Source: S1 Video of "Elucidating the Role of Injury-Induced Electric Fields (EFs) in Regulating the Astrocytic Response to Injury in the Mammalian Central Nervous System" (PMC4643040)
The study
The authors culture purified rat cortical astrocytes (from postnatal day 2 cortex) on fibronectin-coated glass in a narrow chamber, apply constant direct-current electric fields of 0, 4, 40 or 400 mV/mm, and examine cell migration, proliferation, division axis, intermediate filaments and shape.

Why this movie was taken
It is the 0 mV/mm untreated control of a set of four, one per field strength; no field is applied at any time. Single panel, label-free differential interference contrast (DIC, grey relief image, no fluorescent marker), 20x objective, 37°C, 5% CO2. One image every 3 min, 251 frames. The printed clock (hours:minutes) runs from -00:30 to 12:00; 00:00 is the nominal field onset, kept only to match the other movies. The caption places the anode at the bottom and the cathode at the top, but no such marks are evident in the first and last frames. Scale bar 20 µm.

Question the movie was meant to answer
What do the astrocytes look like, and how, if at all, do they move over 12.5 h without an applied field?

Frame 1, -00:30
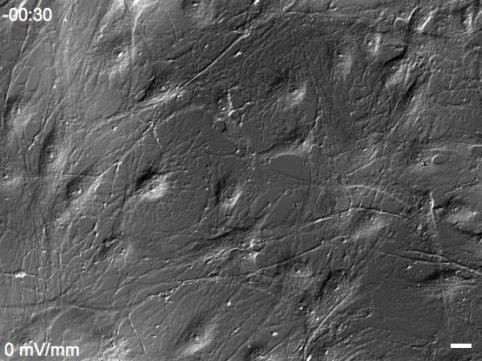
These cortical astrocytes have spread into a nearly confluent sheet on fibronectin, which they grip through integrin adhesions linked to contractile actin, while intermediate filaments (GFAP, vimentin) support the cell body mechanically. Cultured neonatal astrocytes typically become broad and flat, join neighbours through cadherin and gap junctions, and still divide. To move, such a cell must extend a lamellipodium, anchor it and release its rear, and close neighbours restrain this. The experiment asks whether injury-strength electric fields bias that machinery and the division axis; this dish, with no field, shows what the cells do unprompted.

At the start the sheet looks settled. Each astrocyte is thickest around its nucleus, giving the scattered relief mounds, and thins to a lamella so flat that many borders are hard to trace. Fine streaks run through the cytoplasm, probably actin bundles or intermediate filaments, though DIC cannot tell them apart. Long, thin ridges cross several cell widths and could be slender processes or overlapping cell edges. Cells align locally with their neighbours, but the axis differs between regions, so no single polarity dominates. A small smooth patch near the centre may be bare substrate. No cell is clearly rounded for mitosis, and one frame cannot reveal motility.

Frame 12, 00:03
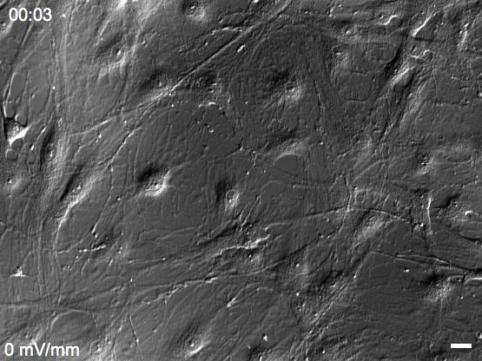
The sheet is remodelling its thin margins while most cell bodies stay put, so the settled look of the first frame hid active edges. Over 33 min most nuclear mounds barely shift, yet broad lamellae slide and ruffle between them. The curved lamellar edge above the large central-left cell spreads outward until it is lost among its neighbours, and a fine process crossing the cells on the left disappears. Actin polymerisation probably drives these protrusions, while adhesions and neighbour contacts hold the cell bodies. The smooth central patch persists with a reshaped rim, still consistent with a gap between lamellae.

One astrocyte at the left margin behaves differently: its flat body progressively draws in and thickens, leaving tethers and scalloped edges. Actomyosin contraction with loss of adhesion would produce this. It may be early mitotic rounding, but local retraction or injury is possible, and no chromosomes or division are visible. None of this requires an applied field.

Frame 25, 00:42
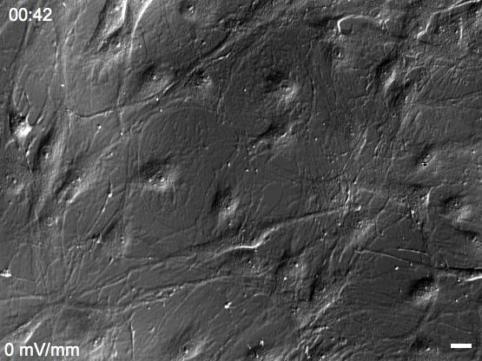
The sheet keeps exchanging territory at its cell margins while most cell bodies creep: over 39 min most nuclear mounds shift by less than about 10 µm, but the large lower-right astrocyte's nucleus slides 11–14 µm toward the centre, so some net movement is already under way. Between the upper-left astrocytes and the large central-left cell, a faint diagonal ridge fades while the neighbouring border sharpens into one continuous curve, probably as lamellae slide over or under each other and contractile actin tightens the edge. Below the centre, a broken, ruffled ridge becomes a smooth, continuous strand by about 00:24, consistent with a margin or process pulled taut. A curled edge builds near the upper right from about 00:30, likely a lamella folding or retracting. The raised rim of the central patch flattens early, perhaps as a lamella spreads over it.

The contracted cell at the left margin becomes more compact and shifts slightly inward, but stays angular and tethered and has not divided. That weakens the mitotic-rounding reading and makes retraction or injury more likely, though slow rounding remains possible.

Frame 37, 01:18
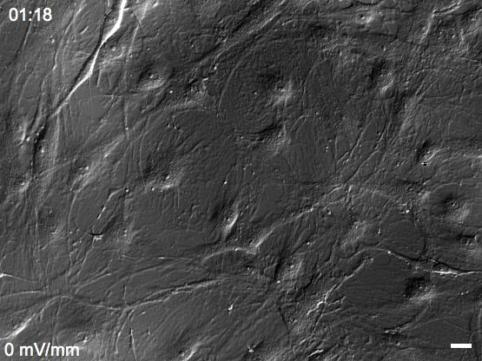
The sheet is mostly trading margins, and its contractions prove reversible: edges thicken, relax and reform within tens of minutes. The nuclear mounds move far more slowly; the fastest followed, the central astrocyte's, shifts about 10 µm in 36 min.

The contracted astrocyte at the left margin is still compact at 00:48, then flattens rapidly from 00:54, leaving thin curved edges and little raised body by 01:18. No daughter cells appear, so mitotic rounding is now unlikely and lethal injury less so; a transient contraction followed by re-spreading fits better, with adhesions probably rebuilt as actomyosin tension falls.

Nearby, the border above the large central-left cell, which I read as tightening, breaks up and fades. A faint diagonal line is present by about 01:00; between 01:06 and 01:18 a thick cord builds along this route from the upper astrocyte toward the left-margin cell. Fine strands at its advancing end at 01:12 suggest a lamella drawing in sideways, though process extension is possible.

Elsewhere, the upper-right curled edge flattens by 00:54, and the taut strand below centre softens.

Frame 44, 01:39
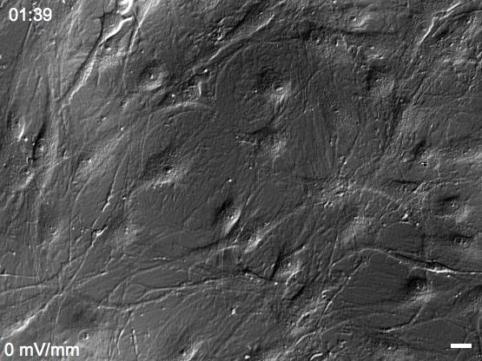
The sheet's margins continue to build and lose tension while the nuclear mounds stay near their places. The thick cord running from the upper astrocyte now slackens: its tip draws back slightly from the left-margin cell, its upper part crumples into folds from about 01:33, and by 01:39 its lower part is a ragged, ruffled edge. A stretched band buckles like this when tension falls or an anchor gives way. The broadening edge supports a gathered lamella re-spreading over a stably extending process, though its origin lies out of view.

Below the same astrocyte, a fine straight strand holds until about 01:33, then shortens toward that cell and is gone by 01:39. This suggests a retraction fibre or thin process losing its distal adhesion and recoiling. Meanwhile, the curved border above the large central-left cell sharpens again by 01:30, so its earlier fading was reversible. No division or net migration is evident.

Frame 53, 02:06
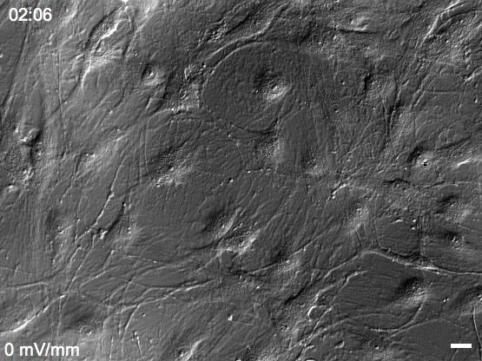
The upper-central astrocyte now spreads outward, the clearest protrusion so far. Its faint outline becomes a smooth convex rim from about 01:48, and by 02:06 the left edge has advanced roughly 10 µm over its neighbours' territory while the nucleus follows by only about 5 µm. Branched-actin assembly probably pushes this edge, with tension in the margin keeping it rounded. Spreading dominates here, but the nucleus moves the same way as the edge, so slow migration cannot be excluded.

Below centre, protrusion fails instead. Beside two adjacent nuclear mounds, a curved lamellar rim forms by 01:48 and curls almost into a loop at 02:00. By 02:06 it has collapsed to a ragged edge closer to the nucleus, and the left mound has flattened. Weak adhesion or renewed contraction could explain this.

The slack upper-left cord keeps shortening and flattening, which supports a lamella re-spreading. The left-margin astrocyte thickens again into a small knob, so its contractions may recur. No division is visible.

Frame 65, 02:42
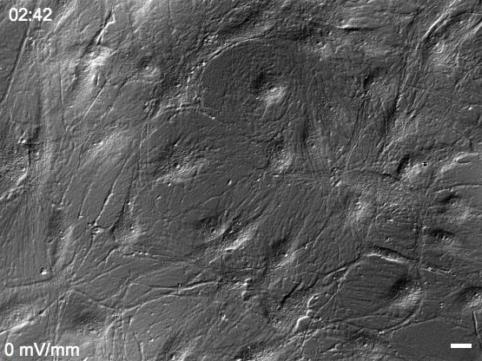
The sheet is redistributing tension at its margins, most clearly around the large lower-right astrocyte. Its upper border thickens into a short, heavy cord from about 02:24, while the continuation to the right thins and breaks up. Actomyosin pulling or a folding lamella could gather the margin like this. On its other side, a ragged inner rim is rebuilt and by 02:42 has moved outward as a thin, straighter edge, so one cell appears to gather one margin while extending another.

Below the upper-central astrocyte, longitudinal streaks sharpen from 02:12 and later converge on a small junction-like spot. They are probably cytoskeletal bundles or membrane folds under tension, pulling on a shared anchor. That astrocyte's left edge stops advancing, its lower border fades into the neighbouring cells and its nucleus barely shifts. On the left, by contrast, an elongated astrocyte's nuclear mound has been gliding along its own long axis, about 12 µm in these 36 min and roughly 40 µm since the start, so this cell is migrating within the sheet.

The left-margin knob flattens again, supporting recurrent, reversible contraction. No division is visible.

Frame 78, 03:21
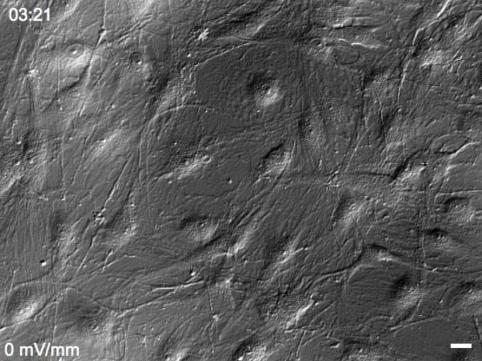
The sheet is straightening its internal lines of tension while its nuclear mounds creep, not all in one direction: over 39 min the central-left and central astrocytes' nuclei each move about 10 µm in opposite directions. Below the upper-central astrocyte, the strand through the shared junction becomes a nearly straight line reaching the neighbour on its right by 03:21, supporting my view that bundles or margins pull on a common anchor. On the left, two slender strands leading to a small knob draw closer together, suggesting gathering of a margin or adjacent processes under tension.

Other edges turn over. The arched border of the large central-left cell breaks up by about 03:00, then reforms as a smooth curve by 03:21, another reversible remodelling. The upper-central astrocyte changes from convex to more angular, probably as neighbouring margins constrain or pull on it. Beside the lower-right astrocyte, the curled inner folds shrink and its heavy upper cord thins, so that earlier gathering was temporary.

At the lower left, one nuclear mound becomes taller and more distinct without rounding; local contraction is likely. No division is visible.

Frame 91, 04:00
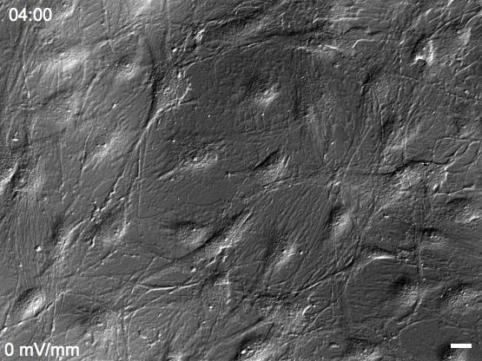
The sheet is consolidating some cell borders while others contract. Along the flank of the upper-left astrocytes, a faint margin deepens from about 03:42 into a continuous curve that joins the two slender strands below it. This probably reflects tension spreading along a shared contractile border or overlapping edges. Between this margin and the upper-central astrocyte, a granular, wedge-shaped piece of cytoplasm becomes distinct, and by 04:00 its free edge is ragged and raised. The smooth arch of the large central-left cell persists just beneath it, so the ragged edge belongs to the wedge.

Below the shared junction, the streaked astrocyte builds a smooth convex upper margin from about 03:33, while the left part of the straight strand fades, so that line of tension was temporary. The central astrocyte's nucleus creeps on about 12 µm toward the left. Near the upper right, a long ridge breaks up and a small, thick, irregular knob forms from about 03:48, suggesting local retraction. It resembles the left-margin cell's earlier contraction, but rounding for mitosis cannot yet be excluded. No division is visible.

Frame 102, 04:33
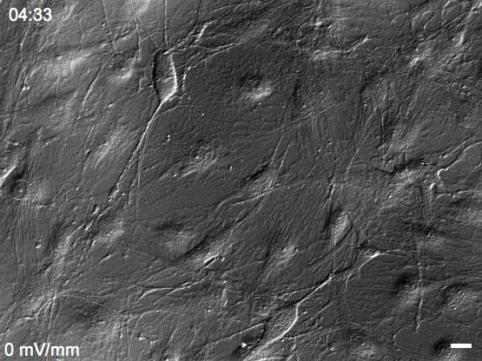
A thin, wedge-shaped lamella between the upper-left and upper-central astrocytes is contracting into a spindle-like band. Its ragged edge holds until about 04:21, thickens by 04:27, then draws inward quickly; by 04:33 it is a smooth, raised rim continuous with a taut cord below, and a faint arch, the neighbouring central-left cell's border, remains where the edge withdraws. This slow-then-fast course suggests actomyosin tension building until adhesions give way, although the start of mitotic rounding could look the same. Whether the wedge is a separate slender cell or part of a neighbour is unclear.

Below the streaked astrocyte, another margin gathers into a straight cord that ends in a thick, curved rim around a separate granular cell body, which also seems to be drawing in. Meanwhile, the upper-right knob rounds up until about 04:21, then flattens without producing daughters, and the tall lower-left mound subsides. Both support reversible contraction over mitosis. Most other nuclei shift little, but the spindle-shaped cell between the central-left and streaked astrocytes moves its body about 15 µm.

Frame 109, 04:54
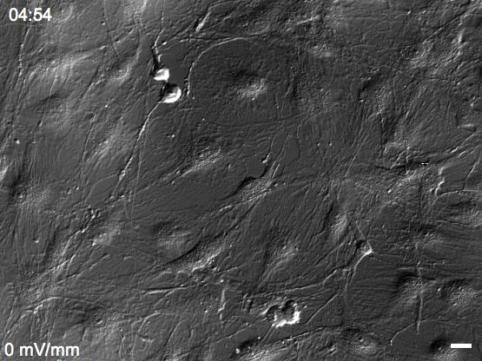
Cell division appears for the first time, without any applied field. The wedge between the upper-left and upper-central astrocytes draws its body into a smooth, thick ovoid by about 04:45, so its contraction was a separate cell rounding for mitosis. At 04:51 two bands lie apart inside a slightly waisted body, probably separating chromosomes, though DIC cannot identify DNA, and by 04:54 there are two compact, rounded daughters. Cortical actomyosin and osmotic pressure typically drive such rounding, and a contractile ring then cleaves the cell. Long tethers persist above and below, probably retraction fibres that can guide spindle orientation and re-spreading; the daughters separate roughly along them.

Below centre, the cell bounded by the thick curved rim rounds by 04:48, roughens and becomes a lobed, blebbing body by 04:54. This probably begins cytokinesis, with cortical blebbing, but apoptosis is possible until two daughters separate.

The surrounding astrocytes stay flat and shift only a few micrometres in these 21 min, so division here needs no general movement of the sheet.

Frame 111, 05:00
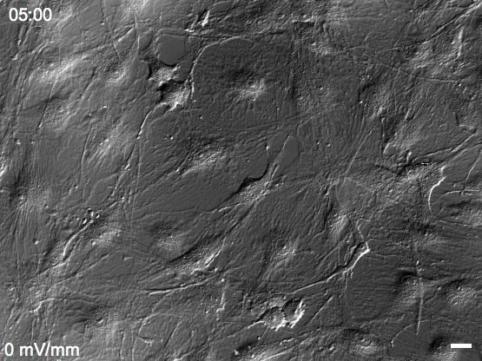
Both cells that entered division are completing it, and their daughters are already returning to the flat state. Beside the upper-central astrocyte, the two daughters stay compact until 04:57, then quickly lose height and send out ragged margins by 05:00. After mitosis, relaxing cortical tension and rebuilt adhesions typically allow such spreading, with Rac-driven actin pushing the lamellae. The upper tether merges into this new margin while the lower one thins, consistent with retraction fibres serving as tracks back over the old footprint. A smooth polygon now outlined above the pair is probably bare substrate being closed in by the daughters' and neighbours' lamellae, although a slight focus change may sharpen its rim.

Below centre, the lobed cell resolves into two adjacent bodies that also flatten, so cytokinesis is now much likelier than apoptosis. This pair lies roughly side by side, whereas the first is stacked obliquely, so the two divisions share no axis, though two are too few to judge orientation.

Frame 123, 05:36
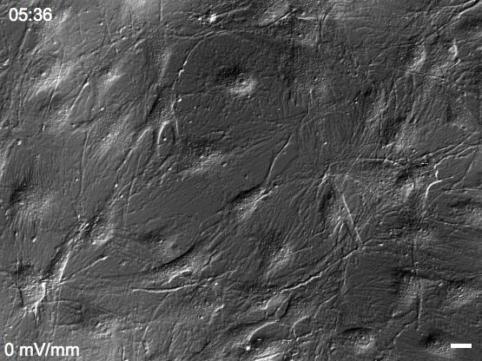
The daughters of both divisions are rejoining the sheet, and the pair beside the upper-central astrocyte is separating along its old axis. The upper daughter flattens by about 05:12 and becomes a narrow, elongated mound as the smooth polygon beside it disappears, supporting closure of a gap by spreading lamellae. The lower daughter shifts its body roughly 15–20 µm away from its sister along the former tether. It sends out forked processes with a concave, arched edge between them, clearest at 05:24–05:30, then partly faded. Actin-driven protrusion with anchored tips probably produces this shape, and the old retraction fibre may guide it. This shift is not unique to daughters: over the same 36 min the undivided upper-central and central astrocytes' nuclei each move about 10 µm.

The pair below centre spreads faster, losing most of its height by 05:06 and then forming curved lamellar rims, which strengthens the division reading. At the lower left, another margin gathers into a cord, and by 05:36 an adjoining body is thick, angular and tethered. Reversible contraction or early mitotic rounding could explain it.

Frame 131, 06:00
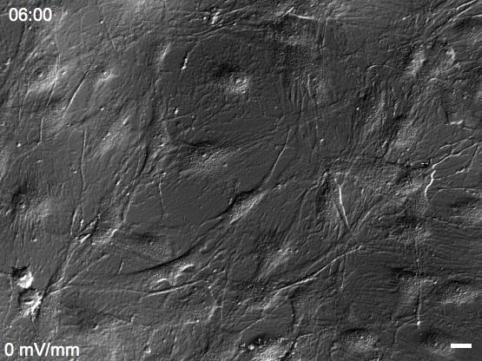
A third astrocyte divides without an applied field, which settles the lower-left contraction as mitotic rounding. Its angular body becomes a smooth, thick ovoid by 05:45 and holds that shape until about 05:51, probably through cortical actomyosin tension and osmotic pressure. A faint band across it around 05:48–05:51 could be aligned chromosomes, though DIC without a DNA marker cannot confirm this. By 05:57 a furrow has split it into two compact daughters, whose surfaces are irregular by 06:00. They separate along the ovoid's long axis, as expected if cell shape and retained adhesions orient the spindle. This axis lies within about 20° of the first division's, while the division below centre runs nearly at right angles to both; three divisions are too few to show either alignment or randomness.

The neighbouring thick cord flattens as this cell rounds, so local tension is probably being redistributed. Farther up, the migrating daughter's arched edge collapses into slender strands by about 05:48, so that protrusion was temporary. The upper-central astrocyte's convex rim also fades, while most nuclear mounds shift only a few micrometres.

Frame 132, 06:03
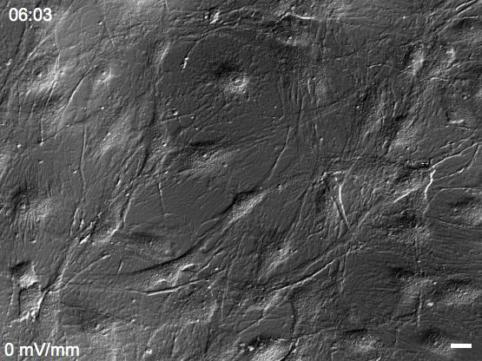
The third pair of daughters is already re-spreading: within 3 min the two compact bodies at the lower left lose most of their height. The lower daughter changes most. It flattens into a four-sided, textured sheet with straight, taut sides and a ruffled margin on the side away from its sister. Cortical tension is probably falling while branched actin pushes out a lamella and new integrin adhesions hold its corners. Retained tethers could set those corners, including the one beside the neighbouring cord. The upper daughter lags, becoming angular but staying thicker.

A distinct boundary remains between the sisters. They may still share a midbody bridge, since abscission in other cultured cells usually comes well after furrowing, but DIC does not resolve one here.

The first pair also flattened abruptly, within minutes of cleavage, so rapid re-spreading looks normal in this unstimulated sheet. Surrounding nuclear mounds barely move, so this remains a local event.

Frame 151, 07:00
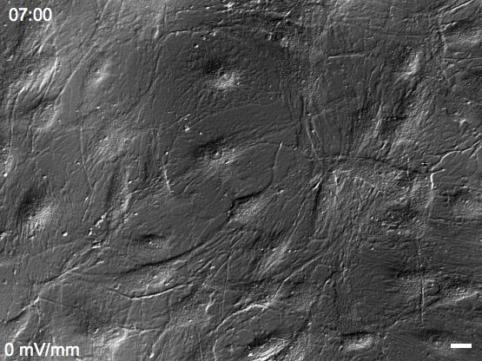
The third pair of daughters finishes returning to the flat sheet, in two different ways. The upper daughter becomes a low mound with a faint, broad margin by 06:12, then fades toward the left margin and is no longer distinct by 06:51. It has probably thinned, moved partly out of view, or both. The lower daughter's four-sided sheet does not last: it narrows into a slender, forked band by 06:30, then merges into a low border by 07:00, so its first spreading was partly reversed, probably by tension along its old attachments.

Meanwhile two neighbours slide past each other. In 57 min the upper-central nucleus moves about 11 µm toward the left and the one just below it, of the large central-left cell, about 10 µm toward the right. Stage drift cannot produce opposite motions, so these cells are migrating inside the sheet. The lower of the two rounds out a smooth convex margin on its leading side by about 06:30, probably a lamella spreading against or over the spindle-shaped neighbour, whose long ridge shortens. Near the shared junction on the right, a taut V-shaped fold relaxes into a broad, striated fan. No new division is visible.

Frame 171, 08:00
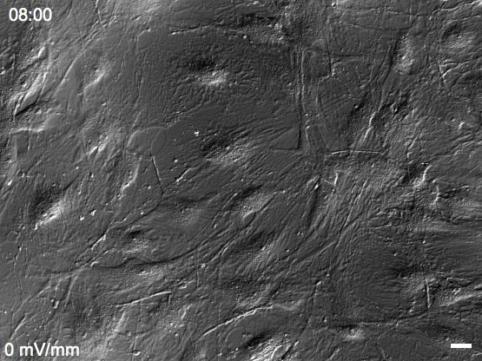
The sheet is moving cell bodies as well as margins, without visible division. Over this hour the upper-central nucleus travels about 11 µm toward the left while the one just below it moves a similar distance toward the right, so adjacent cells keep sliding past each other. The large left-hand astrocyte also starts to carry its thick body toward the centre, by about 14 µm.

Margins turn over faster. The astrocyte just below the upper-central one loses its smooth convex right-hand rim by about 07:21–07:30, and longitudinal streaks later extend across that territory. Its lamella probably thinned, withdrew or slid under a neighbour. On its left, a taut border forms farther out and small rounded lobes appear above it by 08:00, consistent with local protrusion on that flank. The upper-central astrocyte's lower right margin becomes a sharp, nearly right-angled corner, as expected if contractile edges pull on an anchor.

At the lower left, the diagonal cord into which the daughter had merged breaks up after about 07:39, while a border above it becomes continuous; tension has probably moved between neighbours. Nearby, a curled edge closes into a ring around 07:21 and is gone by 07:30, possibly a circular dorsal ruffle.

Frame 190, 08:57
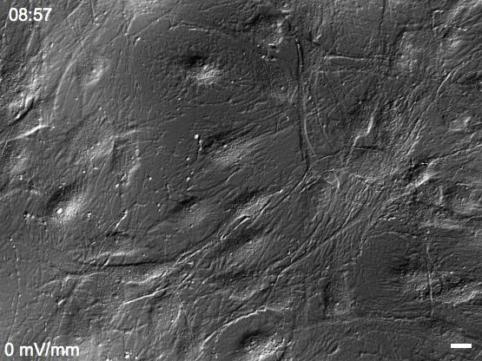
The sheet is linking separate borders into one long line of tension. The upper-central astrocyte's right-angled corner loses its horizontal arm by about 08:18. From 08:30 its vertical border runs into a Y-shaped junction with a diagonal margin that continues into the lower-left border, which straightens as it joins. Contractile actin in neighbouring cells probably pulls through shared adhesions here, so the corner was not a lasting anchor. The small cell above the lower-left border is drawn out along it, its mound becoming low and elongated.

The large left-hand astrocyte keeps moving its cell body, about 15 µm more toward the centre. Its motion is its own: the upper-central nucleus meanwhile travels about 8 µm the opposite way, and the central-left nucleus below it has almost stopped. Granules and a short ragged edge lie behind the left-hand body from about 08:30, consistent with a retracting rear, though repositioning of the nucleus within a spread cell is possible.

On the left flank of the streaked cell, the rounded lobes vanish by 08:09, so that protrusion failed. No division is visible.

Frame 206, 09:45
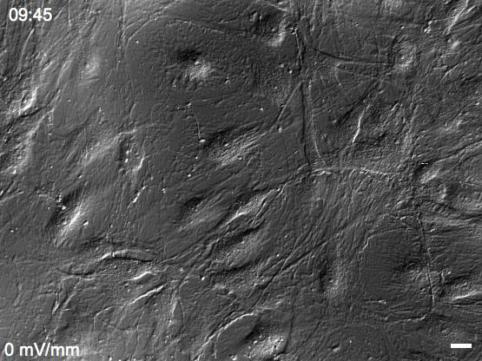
The large left-hand astrocyte keeps relocating its cell body, but it turns. Its nuclear mound shifts only about 8–10 µm, now obliquely toward the lower-left border, and narrows into an oblique ridge, while a granule that lay on it ends up at the trailing side. Actomyosin contraction behind the nucleus, pulling from anchored front adhesions, could do this, and a turn without any field suggests wandering rather than sustained directed movement. Its outer margins are too faint to tell whole-cell migration from nuclear repositioning.

The long tension line is redistributing. From about 09:21 a fine strand branches to the left of the vertical border, the border itself opens into two diverging strands, and a new margin runs rightward from the junction. The lower-left border bows into an arch by 09:45 around the narrow mound of the small cell lying along it; either the straightening pull is easing or a lamella is pushing from below. On the right, a vertical strand strengthens while the broad arched border below breaks up. No division is visible.

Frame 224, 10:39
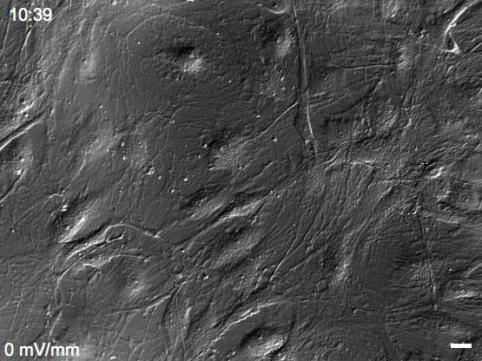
An astrocyte below the lower-left border is opening from a narrow territory into a broad, flat cell. The two strands bounding it diverge from about 10:03, the upper becoming an arched margin while the lower stays tethered; a low, probably nuclear mound emerges between them by 10:21. The border above also advances, roughly 20–25 µm toward the centre, so several nested margins form, with the small elongated cell probably compressed between them. Actin-driven lamellae probably push these edges together, which makes pushing from below the likelier cause of the arch. This cell's origin is uncertain: the re-spreading lower daughter was last distinct far from here, at the lower-left edge of view. The left-hand astrocyte's body shifts little beside it, so its wandering has slowed.

Contraction dominates elsewhere. An upper-right margin gathers from about 10:03 into a thick, hooked cord, and another tightens at the left edge by 10:30. The vertical border's right strand strengthens as its left strand fades, consolidating the line that had opened. No division is visible.

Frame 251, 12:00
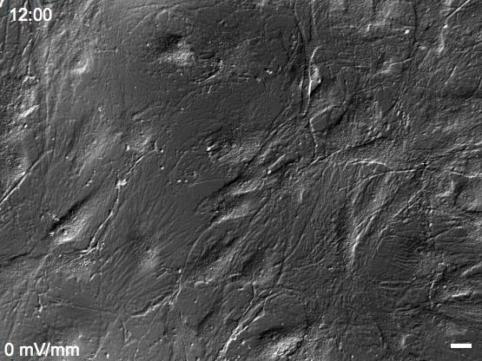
Two astrocytes reposition strongly as the movie ends, in different directions. The one just left of the vertical border draws its nuclear mound against that line by 11:06–11:18. Behind it, a scalloped, branching margin appears, clearest at 11:33 and mostly gone by 12:00, probably a retracting, ruffling rear. Its mound flattens into the border, where a thick, narrow body lies lower down by 11:48; this may be the same cell squeezed along its neighbour, or early rounding. The border kinks and sprouts a side branch.

The broad cell below the lower-left border keeps expanding and now moves. Its nested margins give way between about 10:51 and 11:15, and a new edge forms much nearer the centre. The nucleus follows by about 30 µm in 81 min, with streaks fanning around it, so this is migration behind a spreading lamella, with the left-hand astrocyte yielding territory. The upper-right hooked cord relaxes.

Over 12.5 h without a field, three clear divisions, reversible margin remodelling and slow movements of individual cells occur. Neighbouring nuclei even travel in opposite directions, so the sheet as a whole does not migrate one way.

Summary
These cortical astrocytes form a nearly confluent sheet that does not travel as a whole, yet its cells are active on two time scales. Actin probably pushes out thin lamellae, and actomyosin, adhesions and neighbour contacts pull them back, so margins form and dissolve within tens of minutes. A left-margin cell contracted, re-spread by 01:18, then thickened and flattened again; the upper-central astrocyte spread a broad rim at 01:48–02:06. Three divisions followed: two at about 04:48–05:00 and one at 05:45–06:00. Each cell rounded, cleaved and began re-spreading within minutes. Later, tension lines linked several borders (08:30–08:57), then reorganised as one lower-left cell expanded (10:03–12:00).

Beneath this, many cell bodies creep. The shift is only about 5–10 µm in half an hour, easy to miss between successive frames, but followed as one cell the upper-central nucleus travels roughly 110 µm toward the upper left in 12.5 h.

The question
The movie answers the appearance part clearly and the movement part for individual cells. Without a field, astrocytes are broad, flat, overlapping and streaked, with raised nuclear regions and no common long axis (-00:30, 02:06, 12:00). Some contract into knobs, but the three that formed full, smooth ovoids all divided (04:54, 06:00). They do migrate, slowly and unequally: the upper-central nucleus averages about 9 µm/h; the large central-left one covers about 80 µm the other way, mostly before 08:00; an elongated left-hand cell moved about 40 µm by 02:42 and then nearly stopped; the broad lower-left cell moved about 30 µm in the last 81 min. No single direction is shared across the field, and two of the three division axes lie within about 20° of each other with the third nearly perpendicular. Faint borders, few cells and one field of view prevent a population speed or a test for bias.

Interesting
1. Neighbours slide past each other in bands. The upper-central and upper-left nuclei move left, the central-left one just below moves right, and the central one below that moves left by roughly 100 µm (-00:30 to 07:00). Stage drift cannot produce opposite motions. In models of confluent epithelia, persistent uncoordinated motility coupled to sheet elasticity is enough to give swirls (PMC7075903); something similar may act here. Sure of the opposite motions, unsure of the cause; test by tracking labelled nuclei and measuring how velocity correlates between neighbours.

2. Mitotic tethers may guide daughters. The first pair separated along long tethers, and one daughter then moved 15–20 µm along the old track (05:00–05:36). Retained adhesions could store the mother's polarity, but undivided neighbours moved about 10 µm meanwhile, and in another cultured-cell system spindle movements ignored adhesions and retraction fibres (PMC7521479). Fairly sure of the path, unsure of the cause; cut tethers by laser, or image integrins and the spindle.

3. Contraction without division recurs. The left-margin cell and the upper-right knob (03:48–04:33) thickened and flattened without daughters. Calcium- or Rho-driven actomyosin pulses are possible. Sure of the shape change, not the mechanism; combine calcium and RhoA reporters with ROCK or myosin inhibition.

